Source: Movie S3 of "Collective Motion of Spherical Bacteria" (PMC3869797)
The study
The authors place a 5 µl drop of an overnight (18 h) liquid culture on a glass slide, film the bacteria by phase contrast at 100 frames per second, and measure how the cells' movement depends on cell density and cell shape. The cells in this culture are spheres about 1 µm across.

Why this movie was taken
It is part of the flow analysis of wild-type strain 274 at the upper surface of the drop, with bacteria covering a fraction 0.67 of the area. It is not a direct image: individual cells are not shown. Velocities were computed by optical flow between consecutive frames and averaged onto a 64 × 64 grid; each coloured block is a local value of vorticity (the z-component of the curl of velocity, i.e. local rotation). Dark blue is clockwise and dark red counter-clockwise, each up to about 3 rad/s; the colours between are presumably weaker rotation. Single panel; frame size 100 µm; 2 s of real time, so playback is probably slowed. No clock or scale bar is visible in the frames supplied.

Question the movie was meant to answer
How is local rotation distributed across the field, and how does it change over time?

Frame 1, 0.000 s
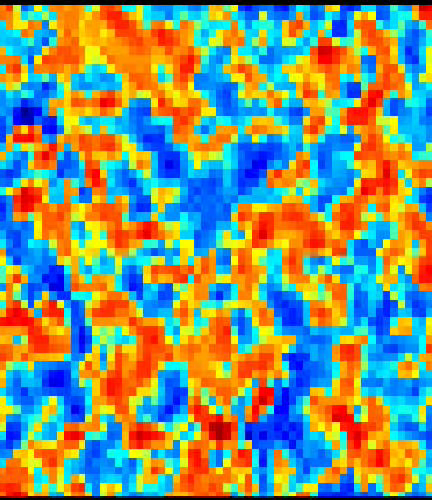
A crowded layer of Serratia marcescens swims at the upper surface of a drop, covering about two thirds of the area. In this species each cell is driven by rotary flagellar motors powered by ion flow across the membrane. A swimmer pushes fluid backward with its flagella and forward with its body, so at this density every cell stirs its neighbours and also collides with them. Rod-shaped swimmers can align side by side and move in streams; these roughly 1 µm spheres lack that steric cue, so any coordination probably depends more on shared flow, contact and flagellar interactions. The experiment asks how far and how long such cells rotate together.

The population is already in disordered, swirling motion. Clockwise and counter-clockwise regions interlock across the field in broadly similar proportions, with no single vortex dominating. Each block is about 1.6 µm wide, yet same-sign patches often span 5–15 µm, so neighbouring cells share local motion over several cell widths. In the close-up, a strong counter-clockwise core lies near a strong clockwise region, which suggests a fast stream or steep shear between them. Vorticity alone cannot distinguish shear from closed whirls, and isolated single blocks may be optical-flow noise. Persistence cannot be judged from one frame.

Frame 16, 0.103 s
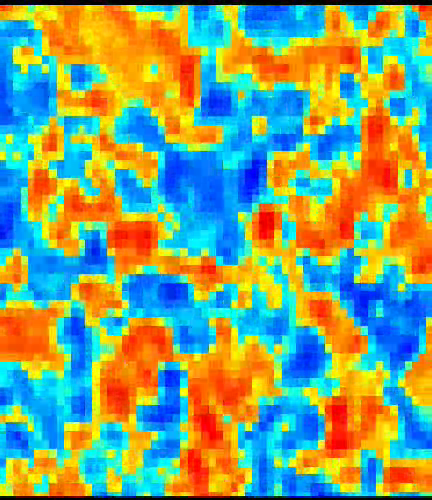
The swimmers are keeping their larger rotating regions going while rebuilding the smaller ones. At this scale viscosity stops flow almost at once when pushing ceases, so a patch that lasts 0.1 s must be continually driven, presumably by many cells still pushing in compatible directions. The broad counter-clockwise band at upper left, the central clockwise region and the counter-clockwise band on the right all keep their sign and approximate place. In the velocity film of the same recording, cells circle on closed paths within the first two, so these are real whirls rather than shear alone.

Smaller regions change faster: the intense clockwise spot near the left edge and the opposed pair at lower centre weaken, while clockwise rotation strengthens and spreads at right, below mid-height. In the close-up, a counter-clockwise patch becomes more compact as clockwise rotation builds below it. Even 3 rad/s vorticity means only about 9° of turning in this time, so no region has completed a turn; cells moving a micrometre or more and colliding probably redirect local flow. Grain also drops by about a quarter over the first 0.09 s, so part of the fading of single spots may be image encoding.

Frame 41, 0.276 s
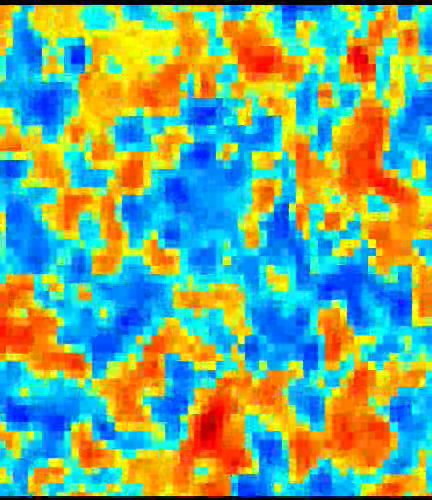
The swimmers are now reorganising rotation on two timescales: broad regions keep their sign while their strength drifts, and patches a few cells wide can disappear or reverse. The central clockwise region first becomes compact and strong, then weakens without breaking up. The velocity film of the same recording shows it as a closed whirl, slow at its centre and flowing near 40 µm/s about 9 µm out, which drifts several micrometres toward the lower left. The upper-left counter-clockwise band fades gradually, probably as pushing there falls out of agreement.

Elsewhere coordination builds: the counter-clockwise region at lower centre steadily develops one of the strongest cores in the field, while the right-hand band persists. Spinning up one region as another fades, with no common displacement of the pattern, fits local driving rather than a drift of the whole drop.

Beside the central region, the intense counter-clockwise core dissolves within about 0.1 s and clockwise rotation then emerges almost in its place. Cells swimming at tens of µm/s would cross several micrometres in this interval, so turnover of the local swimmers could explain this; tumbling or a shifted shear boundary could too.

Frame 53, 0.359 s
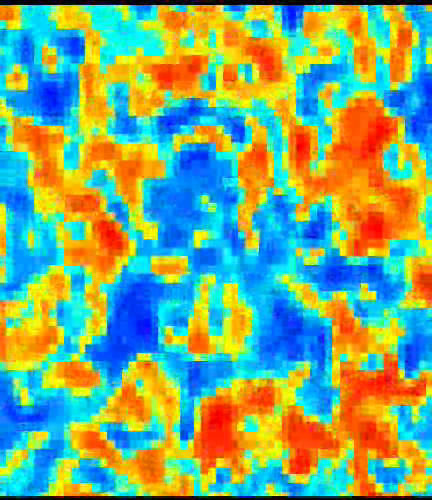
The swimmers are now consolidating rotation in some neighbourhoods while losing it in others, so strong cores are short-lived even where the sign persists. The lower-centre counter-clockwise core, the strongest at the last note, steadily weakens but keeps its sign. On the right, the counter-clockwise band broadens and gains a new core near its lower end, and a clockwise patch left of lower centre becomes denser and more compact. Pushing is probably falling out of agreement in one group as it comes into agreement in others.

In the close-up, a counter-clockwise patch extends up and leftward as a narrow strip, dividing two clockwise regions that were nearly continuous. Where two clockwise whirls sit side by side, their facing edges flow in opposite directions, and that shear is itself counter-clockwise; the strip may therefore be a boundary between them rather than a separate whirl. Cells pushing into the gap could also produce it, and only the velocity field would tell.

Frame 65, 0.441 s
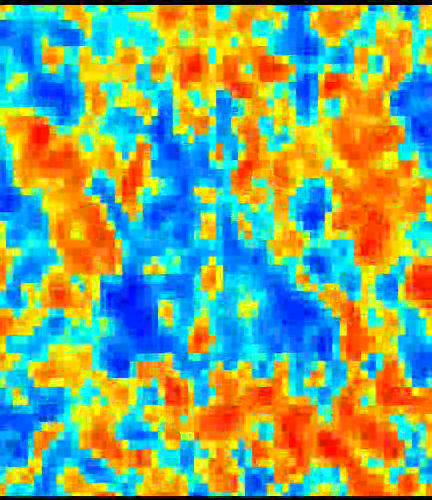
The swimmers are now relinking regions that rotate the same way, so the map's connections change faster than its broad sign pattern. Above the central clockwise region, the narrow counter-clockwise strip shrinks to an isolated patch within about 0.05 s. Clockwise rotation closes around it, leaving an elongated, uneven clockwise zone roughly 30 µm long. In the velocity film of the same recording, the closed path of the central whirl is lost and a new one forms around the dense clockwise patch at its lower left, some 20 µm away, so circulation passes between cell groups inside one clockwise zone. The loss of the strip fits a shear boundary vanishing as neighbouring flows merge, but cells leaving it would look similar.

Counter-clockwise regions also join: separate patches on the left become a diagonal band as its upper end strengthens, and the lower-centre core weakens into a broader band below. To the right of centre, the clockwise bridge breaks up, while a nearby clockwise spot becomes compact and enclosed by counter-clockwise rotation. Linking and splitting occurring together again suggest local pushing, without one signal setting rotation across the field.

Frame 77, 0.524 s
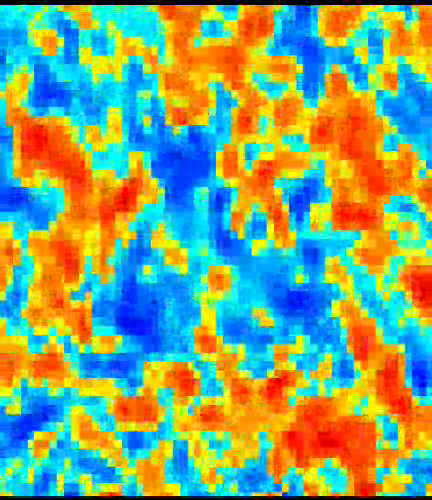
The swimmers are now subdividing the large central clockwise region they had joined, so the connection made in the last interval is brief. Two counter-clockwise spots between its lower left and right cores link into a narrow strip about 20 µm long, then begin to thin. Another counter-clockwise fragment emerges above the left core, while the link between upper and lower clockwise cores weakens. In the velocity film of the same recording, cells circle a closed path around the left core, and speed peaks just inside the strip and falls across it. The strip is therefore best read as shear on the outer flank of the stream rounding that whirl, not as a separate counter-rotating whirl.

A counter-clockwise spot inside the left core fades within about 0.04 s, so small opposing motions can also be absorbed. At lower right, counter-clockwise patches consolidate into a strong region roughly 20 µm across, probably as more cells there push compatibly; flow closes on itself there too. The enclosed clockwise spot right of centre shrinks instead. Cores outlast the bridges between them, suggesting that weak links are most easily overturned by a few redirected cells.

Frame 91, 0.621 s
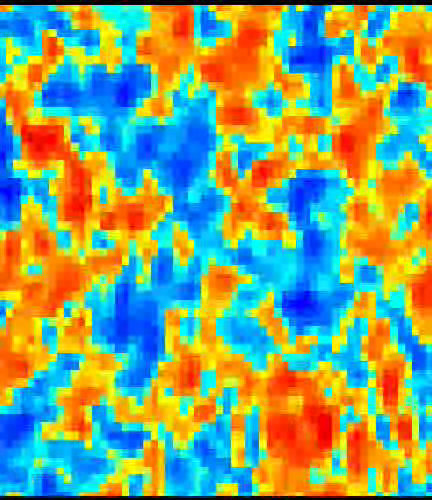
The swimmers are now rebuilding the links between clockwise regions along new lines, while the strongest cores keep their places. The counter-clockwise strip between the two central clockwise cores stops thinning; it persists and thickens on its left side. The left core meanwhile loses its weaker right flank, joins the clockwise patch below and becomes a narrower, slightly weaker column. The velocity film of the same recording still shows a closed whirl at the left core by about 0.58 s, with the strip on the outer side of the stream around it, where speed falls from over 40 to under 20 µm/s within about 8 µm. Persistent shear beside a persistent whirl thus explains the strip's survival.

The clockwise spot right of centre, which had been shrinking, strengthens and links to the right core, forming a chain roughly 30 µm long. At upper left, pale clockwise rotation gradually intensifies into a band, while the neighbouring counter-clockwise diagonal breaks into separate cores. Weak rotation therefore need not be dying: neighbouring cells probably come back into compatible pushing within about 0.1 s, faster than any whirl could complete a turn.

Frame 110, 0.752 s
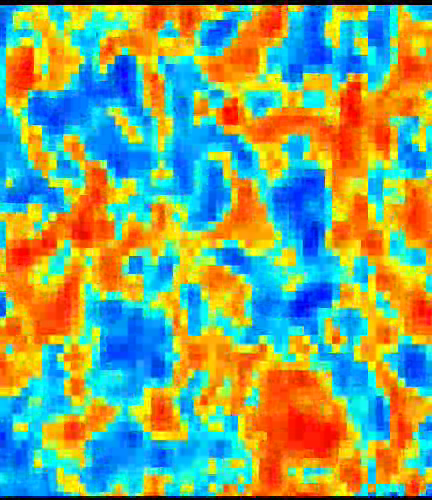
The swimmers are now enlarging one rotating domain while a nearby merger begins to come apart. At lower right, counter-clockwise patches fill in around a persistent core, making a nearly continuous region over 20 µm across. It has stayed strong since about 0.52 s. In the velocity film of the same recording this is a closed whirl whose rim speeds up until, by about 0.74 s, nearly all cells 9 µm from its centre exceed 40 µm/s. That is at least 50° of circling in 0.23 s, against about 20° from 3 rad/s vorticity, so this map's scale probably understates the turning. Steady pushing by many cells must sustain the whirl and probably recruits its margins.

At upper left, two clockwise regions fuse more broadly by about 0.69 s, while the intense counter-clockwise core beside them dissolves. A small counter-clockwise fragment then lengthens into a sliver within the merged region, and its right-hand part weakens into strips. Opposing spots were absorbed earlier; this one grows, perhaps because the surrounding cells are already falling out of agreement. New shear between diverging streams would look similar.

The right-hand clockwise chain also thins between its two strong cores, again showing that links are weaker than cores.

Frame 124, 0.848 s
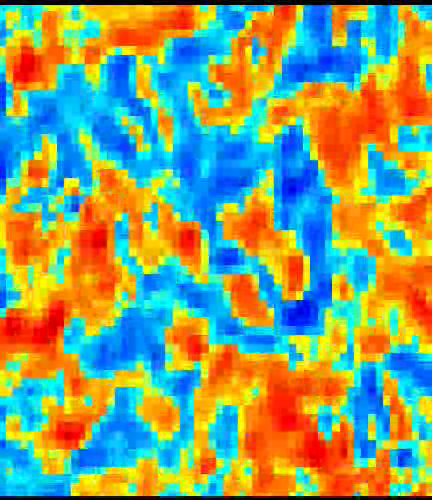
The swimmers are now exchanging connections: as one pair of counter-clockwise regions links and parts, clockwise regions join through the gap. In the close-up, weak counter-clockwise rotation first strengthens into a bridge, and by about 0.81 s its middle has become an intense core. The bridge to the triangular patch beside it is then cut, and clockwise flow from above reaches the clockwise spot below. In a two-sign map, cutting one link can open the other, so a single small group of redirected cells may explain both. The change looks abrupt after 0.81 s, but the map also becomes smoother then, so its speed is uncertain.

The right-hand clockwise chain, which had thinned, fills in to a column about 40 µm long, so weak links can also recover. The large lower-right counter-clockwise domain persists, but clockwise rotation nicks its right margin and its shape becomes less compact. Rotation on that right side falls to nearly nothing while its left part stays strong, and the closed path seen in the velocity film shifts the same way by a few micrometres. The whirl is therefore moving across the layer, so the margin may be lost because the whirl has left it, rather than because the cells there stopped pushing.

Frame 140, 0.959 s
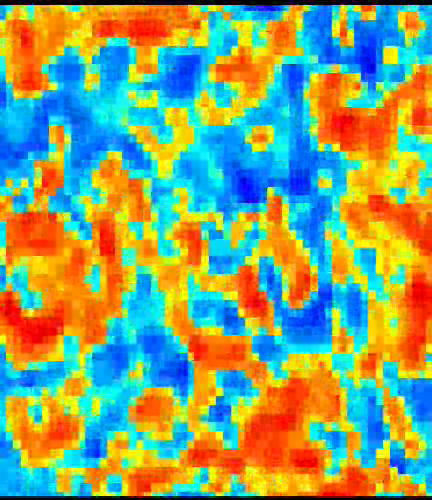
The swimmers are now winding up a second strong counter-clockwise whirl at far left. Patches there close into a rounded domain roughly 25 by 35 µm; the counter-clockwise share rises from 80% to about 90% by 0.92 s, and the velocity film of the same recording shows cells circling a closed path at its strong lower core. Neighbouring groups probably came into compatible pushing over less than 0.1 s.

Beside it, counter-clockwise flow splits a clockwise region. In the close-up, a core left of centre sends a weak extension upward from about 0.87 s, fuses with the band beside it by about 0.92 s, and joins the counter-clockwise region above by 0.96 s. The clockwise arm it crosses fades to a small fragment. This gradual build-up fits cells at the core's edge being redirected in turn, although a strengthening shear boundary would look similar.

Within the central clockwise region, a core intensifies after about 0.90 s, while the strong core at the foot of the neighbouring column weakens; the column itself survives. The lower-right counter-clockwise domain narrows to a diagonal band as clockwise spots enter both flanks, but its interior still circulates on a closed path with streams above 40 µm/s at its rim.

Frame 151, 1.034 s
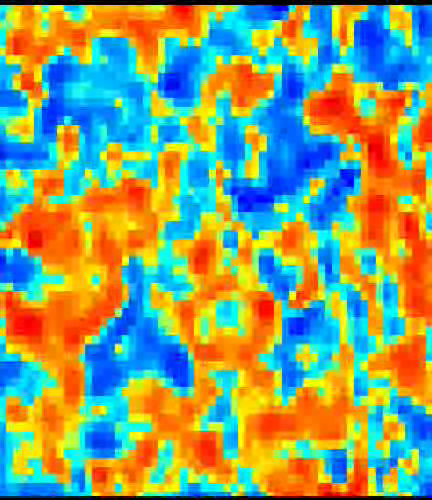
The swimmers are now building two opposed domains side by side at upper right. In the close-up, weak counter-clockwise rotation between two strong regions strengthens downward from the upper one, forming a thin bridge by about 0.99 s and then a thick column some 30 µm long. Beside it, the two clockwise cores join into a broad, stronger arc. Opposite vortices side by side both drive flow the same way along their border. The velocity film of the same recording shows just such a stream: speed peaks above 40 µm/s where the sign changes, runs parallel to the border, and falls to about 20 µm/s inside the arc. One stream, shearing in opposite directions on its two flanks, therefore accounts for both domains; two independently recruited whirls are not needed.

The far-left counter-clockwise whirl holds. Left of lower centre, pale clockwise rotation gathers into a compact triangular region, while the lower-right counter-clockwise domain, compact until about 0.99 s, weakens and flattens. The gradual build-up before 1.02 s is reliable; the final sharpening coincides with a sudden smoothing of the map and covers two updates in one step, so its speed is uncertain.

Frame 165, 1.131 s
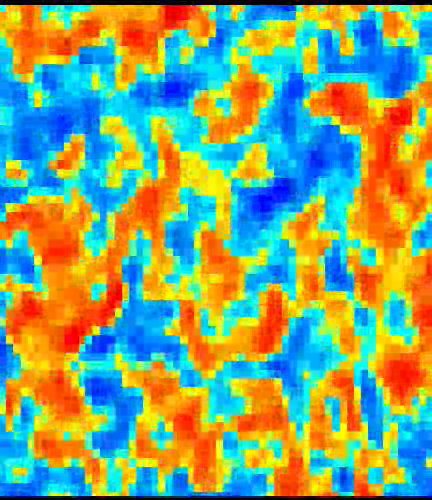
The swimmers are now sustaining the opposed pair at upper right while reshaping its clockwise half. The counter-clockwise column keeps its place for another 0.1 s, and the fast stream along the border persists beside it. The clockwise arc loses its small outer lobe, first eaten into by counter-clockwise patches, and straightens into a diagonal band about 30 µm long with two strong cores. The column's lower part also weakens and becomes patchy, so the two flanks of one stream need not change together, probably because other cells shape each outer side.

The long-lived lower-right counter-clockwise domain breaks into fragments as clockwise rotation enters it. In the velocity film of the same recording cells there still circle a closed path, but only about half of those 9 µm from its centre now exceed 40 µm/s, so the whirl is slowing as its cells lose agreement rather than vanishing at once.

Near lower centre, a counter-clockwise ring first fills in weakly, then opens into a U as clockwise rotation enters from above. The triangular clockwise region loses its strong right foot and extends downward on its left. The far-left counter-clockwise whirl, about as strong as before, stretches upward.

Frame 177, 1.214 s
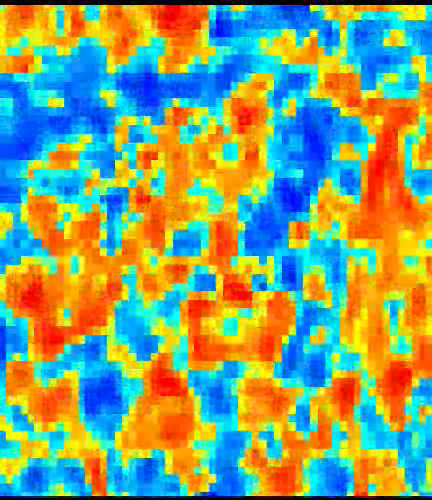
The swimmers are now spreading counter-clockwise rotation through the upper centre, beside the long-lived clockwise band. Scattered weak patches there fill in over about 0.05 s and join a region roughly 25 µm across. Across the same interval the clockwise band narrows and turns more upright, but keeps its strong cores. Cells at its margin are probably being redirected while those inside still push compatibly; a sideways shift of the stream would look similar.

The right-hand counter-clockwise column recovers its patchy lower half, so the weakening in the last note was temporary. Near lower centre, a new counter-clockwise core caps the U and rebuilds a ring.

In the close-up, the large counter-clockwise region at far left fades internally and a clockwise strip strengthens into its upper margin from about 1.17 s, yet its lower cores stay strong. In the velocity film of the same recording cells still circle a closed path around those cores at about 1.16 s, so a whirl can thin from inside while its flow stays closed. The neighbouring triangular clockwise region shrinks and weakens too, so one sign is not simply replacing the other.

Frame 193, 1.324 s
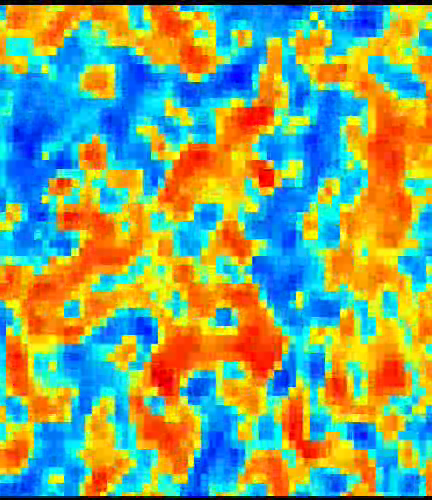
The swimmers are now gathering scattered counter-clockwise rotation into two strong domains. Near lower centre, the weak middle of the ring fills in, and the region then strengthens and joins the core to its lower left, making a bridge about 30 µm wide. Cells inside the ring probably came to push compatibly with those around them. The filling coincides with a smoother map near 1.25 s, so its speed is uncertain, but the later strengthening is gradual. By the end a small clockwise spot sits above the bridge, so agreement is incomplete.

In the close-up, the broad upper-centre region loses its left margin to clockwise rotation and concentrates into a diagonal band with a stronger core. Within the clockwise domain beside it, a faint counter-clockwise speck grows over about 0.08 s into a compact spot. A few redirected cells could seed it, as could shear between clockwise cores.

The long-lived clockwise band weakens above and extends downward, probably because its driving shifts to other cells, while the right-hand counter-clockwise column persists.

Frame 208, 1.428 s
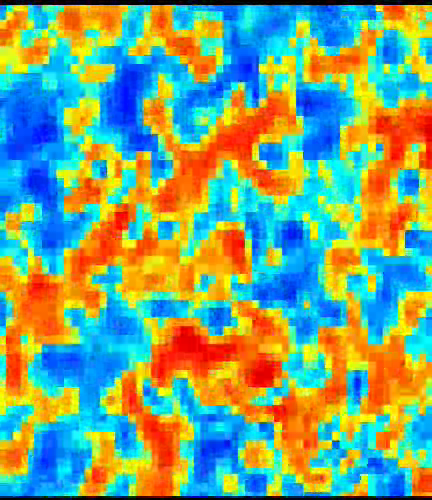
The swimmers are now lining up counter-clockwise rotation along a diagonal while breaking the long-lived clockwise band beside it. The upper-centre cores fuse into a continuous strip over 30 µm long, and its lower end reaches the left-hand diagonal by about 1.38 s. That junction then becomes patchy, so again the link is less durable than the cores. The fusion proceeds in ordinary small steps, which fits neighbouring cells being drawn in one group after another.

The clockwise band keeps strong upper and lower cores but weakens between them, probably because cells there no longer push compatibly. In the upper-left clockwise domain, the compact opposing spot breaks into weak patches as two clockwise cores intensify on either side; this favours shear between the cores over a seed of redirected cells, without proving it.

The lower-centre bridge concentrates into two stronger cores and loses its left foot. The right-hand column also erodes, as clockwise rotation enters its outer side and lower end.

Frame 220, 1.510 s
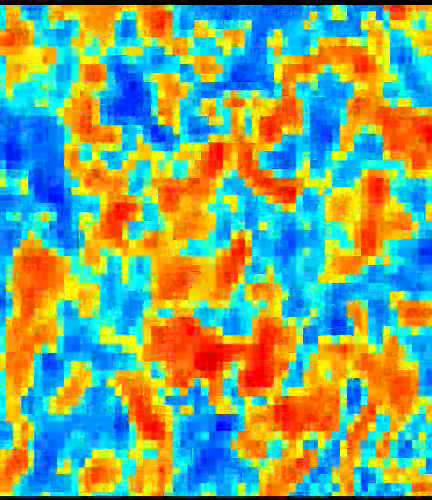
The swimmers are now separating two strong counter-clockwise domains while breaking the upper-centre diagonal they had just assembled. In the close-up, weak clockwise rotation cuts beneath the lower-centre domain by about 1.47 s. Below the cut, scattered counter-clockwise rotation gathers into a compact region roughly 15–20 µm across. The clockwise gap beside the upper domain meanwhile shrinks to a narrow strip. Such strips between same-sign domains fit shear where their facing edges oppose each other, although cells pushing through the gap would look similar.

The diagonal thins from about 1.47 s and is in pieces by 1.51 s, probably as cells along it turn out of agreement. Its upper end had joined an arc around the neighbouring clockwise core, and that arc persists. The right-hand column also divides, but its lower half concentrates into a core, so erosion there was partly regrouping. The lower clockwise core of the long-lived band briefly recovers, then fades gradually, so even persistent cores are temporary.

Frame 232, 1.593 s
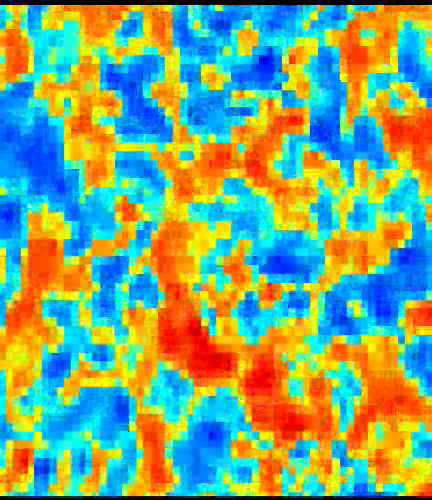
The swimmers are now reconnecting counter-clockwise domains along a new, steeper line and closing a whirl at the centre. The clockwise gap that had separated the two central domains closes on its left side by about 1.55 s, so that separation lasted less than 0.1 s. The upper part of the broken diagonal also joins them, forming a nearly continuous chain about 60 µm long that reaches the lower-right core. In the velocity film of the same recording, flow becomes a closed path around the middle of this chain by about 1.57 s. One whirl and the bending streams beside it thus make up the chain; its length does not mean that all these cells circle together. The upper neck thins again by 1.59 s while the strong lower core persists.

Cells outside the chain lose agreement. The counter-clockwise core to its left shrinks to a spot, and the spur to its right breaks up. The long-lived right-hand column fades over about 0.05 s, so its regrouping last time was brief; clockwise rotation meanwhile strengthens below and outside it.

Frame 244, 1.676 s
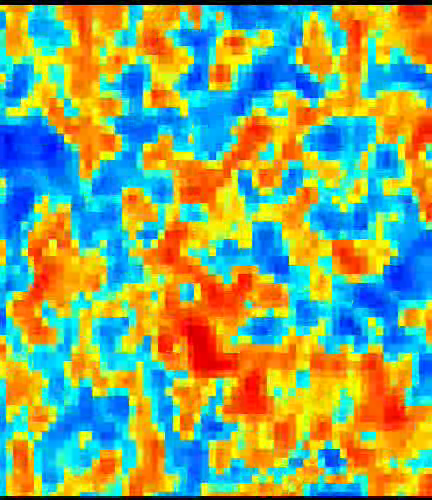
The swimmers are now spreading counter-clockwise rotation across the lower right while the strong cores that anchored it shrink. In the close-up, the clockwise strip between the lower core and its right-hand neighbour breaks up by about 1.63 s, and weak counter-clockwise rotation fills in to make a patchy domain roughly 45 µm wide. The lower core meanwhile loses its tail, and the upper one sheds its left flank from about 1.62 s, leaving a compact L-shaped centre.

A smaller core does not mean weaker driving. In the velocity film of the same recording the L marks the middle of the central whirl, and the share of its rim above 40 µm/s, about 9 µm out, rises from under half to about three quarters over this interval. Cells around it are therefore swimming together faster, and the wide, weak rotation at lower right is probably gentler shear beyond that stream.

Above the L, scattered counter-clockwise patches gather as the clockwise region beside them narrows. The upper-left clockwise domain also strengthens near the edge, where flow circles a closed path too. Rotation is weakening in some places and concentrating in others, again without any field-wide trend.

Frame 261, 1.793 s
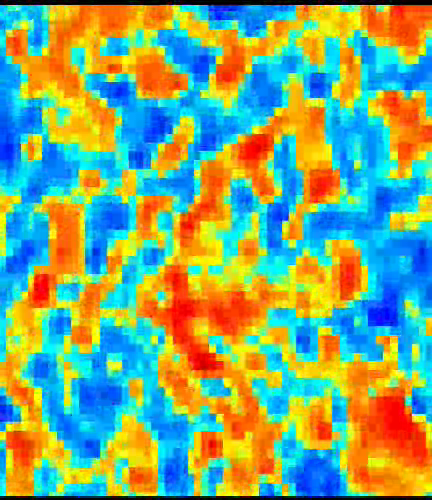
The swimmers are now drawing the patchy lower-right domain back into separate strong cores, so the wide, weak rotation of the last note was brief. Counter-clockwise rotation strengthens steadily toward the right edge into a core within a region roughly 20 µm wide. Beside it, a small clockwise spot grows into a compact patch about 10 µm across, and weak clockwise rotation divides the rest of the domain. Separately recruited cells or shear could strengthen both; the velocity film of the same recording shows no distinct stream along their border.

At the top edge, toward the left, counter-clockwise rotation fills almost all of an area about 18 µm wide by 1.74 s and flow closes there, while the clockwise domain below it weakens from about the same time and admits a counter-clockwise spot. The cells of that older whirl probably no longer push compatibly.

In the close-up, the small clockwise hole above the L-shaped core shrinks and fills over about 0.08 s. The L then narrows while strong counter-clockwise rotation extends upward and to the right, leaving its foot as a compact spot. Driving is probably passing to neighbouring cells rather than stopping, since the central whirl stays closed.

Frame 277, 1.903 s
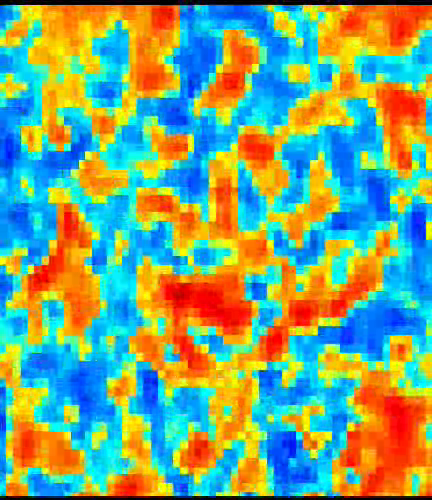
The swimmers are now concentrating counter-clockwise rotation at the centre while its surroundings turn clockwise. In the close-up, the branched core condenses into a thick bar about 20 µm long as its former foot weakens from about 1.87 s. In the velocity film of the same recording the bar is the slow middle of the closed central whirl: most cells 9 µm out exceed 40 µm/s, so many cells pushing around it, rather than those in the bar alone, keep it turning. Clockwise specks above the bar gather by about 1.87 s and widen into a strip by 1.90 s, undoing the recent filling of a similar hole; more clockwise rotation enters at its right. Shear outside the whirl's fast rim could produce these boundaries, as could redirected cells.

Farther right, the isolated upright core gives way to a diagonal band about 35 µm long while clockwise rotation broadens beneath it, fitting a stream along their border. At left, separate cores join into another diagonal.

The right-edge counter-clockwise core near the bottom stays strong and extends downward, while the clockwise patch beside it shifts away and becomes less compact. Neighbouring opposed domains therefore need not change together.

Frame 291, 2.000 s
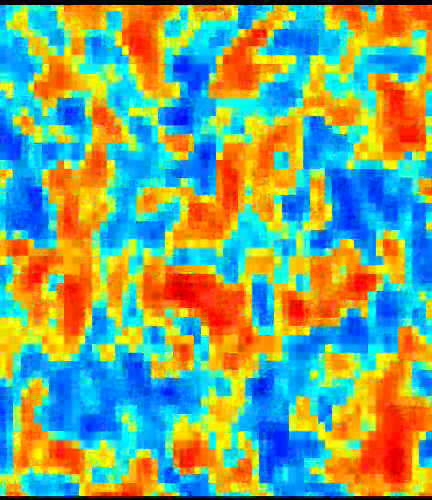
The swimmers are now sustaining the central counter-clockwise bar while joining scattered clockwise rotation below and to its left. In the close-up, the bar's trailing foot shrinks to a spot as the clockwise region beneath widens to about 40 µm across; the clockwise share there rises steadily from 73% at 1.92 s to 85%, probably as cells came into compatible pushing. Beside the bar, a clockwise spot lengthens into an upright strip by about 1.95 s while the counter-clockwise cores on both sides stay strong. The velocity film of the same recording puts this strip along the fast stream circling the bar's closed whirl, so it is probably that stream's outer shear. The bar links to its right-hand neighbour beneath this strip, but the link then weakens.

At far left, counter-clockwise patches join into a column about 40 µm long. The lower-right domain keeps its core but narrows.

Over these 2 s, counter-clockwise rotation always held about half the area, while the pattern lost most of its memory in about 0.2 s. In swarms of rod-shaped bacteria jets and vortices also last about 0.2 s and span about 10 µm (PMC4598630). A few closed whirls outlived this several-fold; most regions were briefer, locally driven motion.

